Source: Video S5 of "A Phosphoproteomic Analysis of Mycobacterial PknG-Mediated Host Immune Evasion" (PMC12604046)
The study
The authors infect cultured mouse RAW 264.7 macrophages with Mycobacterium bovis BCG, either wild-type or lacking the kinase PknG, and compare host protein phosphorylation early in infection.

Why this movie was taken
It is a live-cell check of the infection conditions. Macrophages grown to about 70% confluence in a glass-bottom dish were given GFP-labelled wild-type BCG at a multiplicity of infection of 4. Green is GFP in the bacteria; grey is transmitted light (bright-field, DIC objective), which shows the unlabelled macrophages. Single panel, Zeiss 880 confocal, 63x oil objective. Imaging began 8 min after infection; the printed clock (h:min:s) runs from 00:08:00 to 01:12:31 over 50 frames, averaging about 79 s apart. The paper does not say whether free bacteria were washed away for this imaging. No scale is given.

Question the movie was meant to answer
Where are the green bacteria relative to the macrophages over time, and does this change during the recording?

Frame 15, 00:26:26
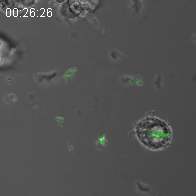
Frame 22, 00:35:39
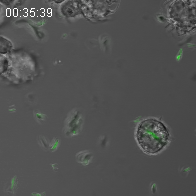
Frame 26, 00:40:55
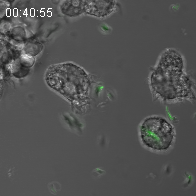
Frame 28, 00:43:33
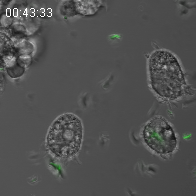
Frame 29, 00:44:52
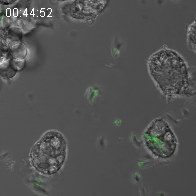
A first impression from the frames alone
The loaded macrophage often elongates across its bacterial bundle, not along it. Seen: when this cell is clearly elongated, the GFP streak usually crosses its short axis (frames 10, 35, 43, 44, 50). At frame 37 the streak lies in a groove between two lobes. From frame 35 the streak ends are often at both margins of that short axis. Frames 28-29 are a counterexample, with streak and cell axis closer to parallel. Established: a stiff rod fully enclosed in a cell would be expected to stretch the cell along the rod. Inference: the bundle may act like a strut or belt, with the cell folding over it from both sides, which would explain why closure stays incomplete for nearly an hour. The notes record the groove and the spanning streak but not this geometry.

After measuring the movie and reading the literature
Bacterial bundle does not set macrophage's long axis
One macrophage holding a rod-like clump of bacteria is clearly stretched across the clump in only 4 of its 10 most elongated frames, so the film shows two brief episodes and not a steady rule; what causes the stretching was not tested.

The tests that the strut idea needs (z-stacks, a membrane dye, outside-only staining, inert rods) cannot be run on this single-plane movie. The test that could be run, the angle in every frame, came out against the claim.

The first reader noticed that one macrophage carrying a long bundle of GFP-BCG seems to stretch across the bundle, and suggested that the cell folds over it as over a strut.

Some of the geometry is seen. In frames 10-12 the cell is pear-shaped or oval and the streak crosses it at 76-85 degrees. At frame 35 it crosses at about 89 degrees, and at frame 37 it lies at a notch between two lobes. But 'usually' fails: among the 10 frames with axis ratio at least 1.2, four are above 60 degrees, three oblique and three below 30. Over all 41 frames the median is 31 degrees. Named frames 43 and 50 are oblique (41 and 58), and frame 44 is nearly round. Weighting by elongation gives +0.05 on a scale from -1 (across) to +1 (along), and 42% of time-shifted pairings are as low or lower. Successive frames are not independent, so these are two clear transverse episodes in one cell.

My reading is that the axis has no steady relation to the bundle. The bundle turns slowly, while the axis of a nearly round cell changes from frame to frame (median axis ratio 1.10 over frames 14-50). The strongest transverse run follows a lobe being withdrawn. One neighbour with no visible bundle reaches 1.5. That crawling sets the shape is inference.

Some measurements go against this reading. Frames 14-34 lean along the bundle, which I did not test separately. The five most elongated frames have a median of 58 degrees. Frames 35-37 turn transverse just as the streak reaches both margins.

Other fields are mixed. Of four elongated bundle-carrying cells, two lie along the bundle (6-15 degrees) and two at 59-75, one of these on a single borderline frame. These 16 frames, chosen by eye from six cells, contradict a consistent rule but cannot measure a weak one.

The source paper uses the videos only to confirm uptake. Figure 1 is too coarse for geometry, and the supplement only lists the videos. Incomplete uptake of long fibres is known in this cell line with asbestos and in rat macrophages with nanowires; the passages read report no such angle. What is left is a possible brief folding in one cell, three frames, cause untested.

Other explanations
1. Strut or belt, the cell folding over the bundle. About 8% as a general mechanism. For: notch and margin-to-margin streak at frames 35-37; frames 10-12; S6 cell at 59-75 deg. Against: frames 14-34 lean along the bundle; in S3 cell B a bundle filling 92-94% of its chord sits in a cell of axis ratio 1.03 and 1.15, and at frame 37 the GFP mass is curved along the margin.

2. Bundle stretching or guiding the cell along itself. About 15%. For: S4 cell B and S3 cell A frame 27 (6-15 deg); main frames 14-34 and 28-29. Against: whole-movie value +0.05; frames 10-13 and 35-37; S6 cell.

3. Bundle above or below the cell with unrelated shape. Cannot be excluded: one plane, no membrane or outside-only stain.

4. Measurement error. Real for frames 41, 42, 45 and 46, nearly round or touched by debris or a neighbour; where both were done (42, 45, 46), automatic and hand angles differ by 38-54 deg. Frames 29, 35, 36 and 43 also shift by 22-27 deg. It does not affect frames 10-12.

'Closure incomplete for nearly an hour' is not shown: nothing marks the membrane or the outside of the bacteria.

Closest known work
Nearest: PMC6549298 (opened, passages): live RAW 264.7 cells with fluorescent asbestos; fibres over 10 um partly internalised, cells survive. Same cell line and rod-like load; no axis angle in the passages read.

PMC12998087 (opened, passages): time-lapse of rat alveolar macrophages on silver nanowires; long flexible fibres are bent into the cell, stiffer ones stay incompletely taken up. Different: inert single fibres; no angle to the cell axis in the passages read.

PMC7416115 (opened, passages): Dictyostelium RGBARG mutants engulf rod-shaped targets, including M. smegmatis, poorly. Different organism; measures uptake.

PMC5319838 and PMC8674758 (search abstracts only, not opened): macrophages taking up M. tuberculosis aggregates; about death and inflammation.

Left as new: nothing established. Only a possible brief folding in one cell, 3 frames, remains undescribed in what I read.

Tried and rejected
Global-threshold watershed failed on the uneven background. Polar edge tracing cut off lobes in elongated frames. Uncleaned halo masks included attached bacteria. Masks were therefore cleaned with four settings and hand-checked. Automatic tracking in the other movies merged neighbours and was replaced by hand outlines, chosen by eye and few. The method recovers the visible case: frames 10-12 at 76-85 deg. Not run: a separate significance test of the along-bundle lean in frames 14-34, and a systematic axis-ratio series for cells without bundles.

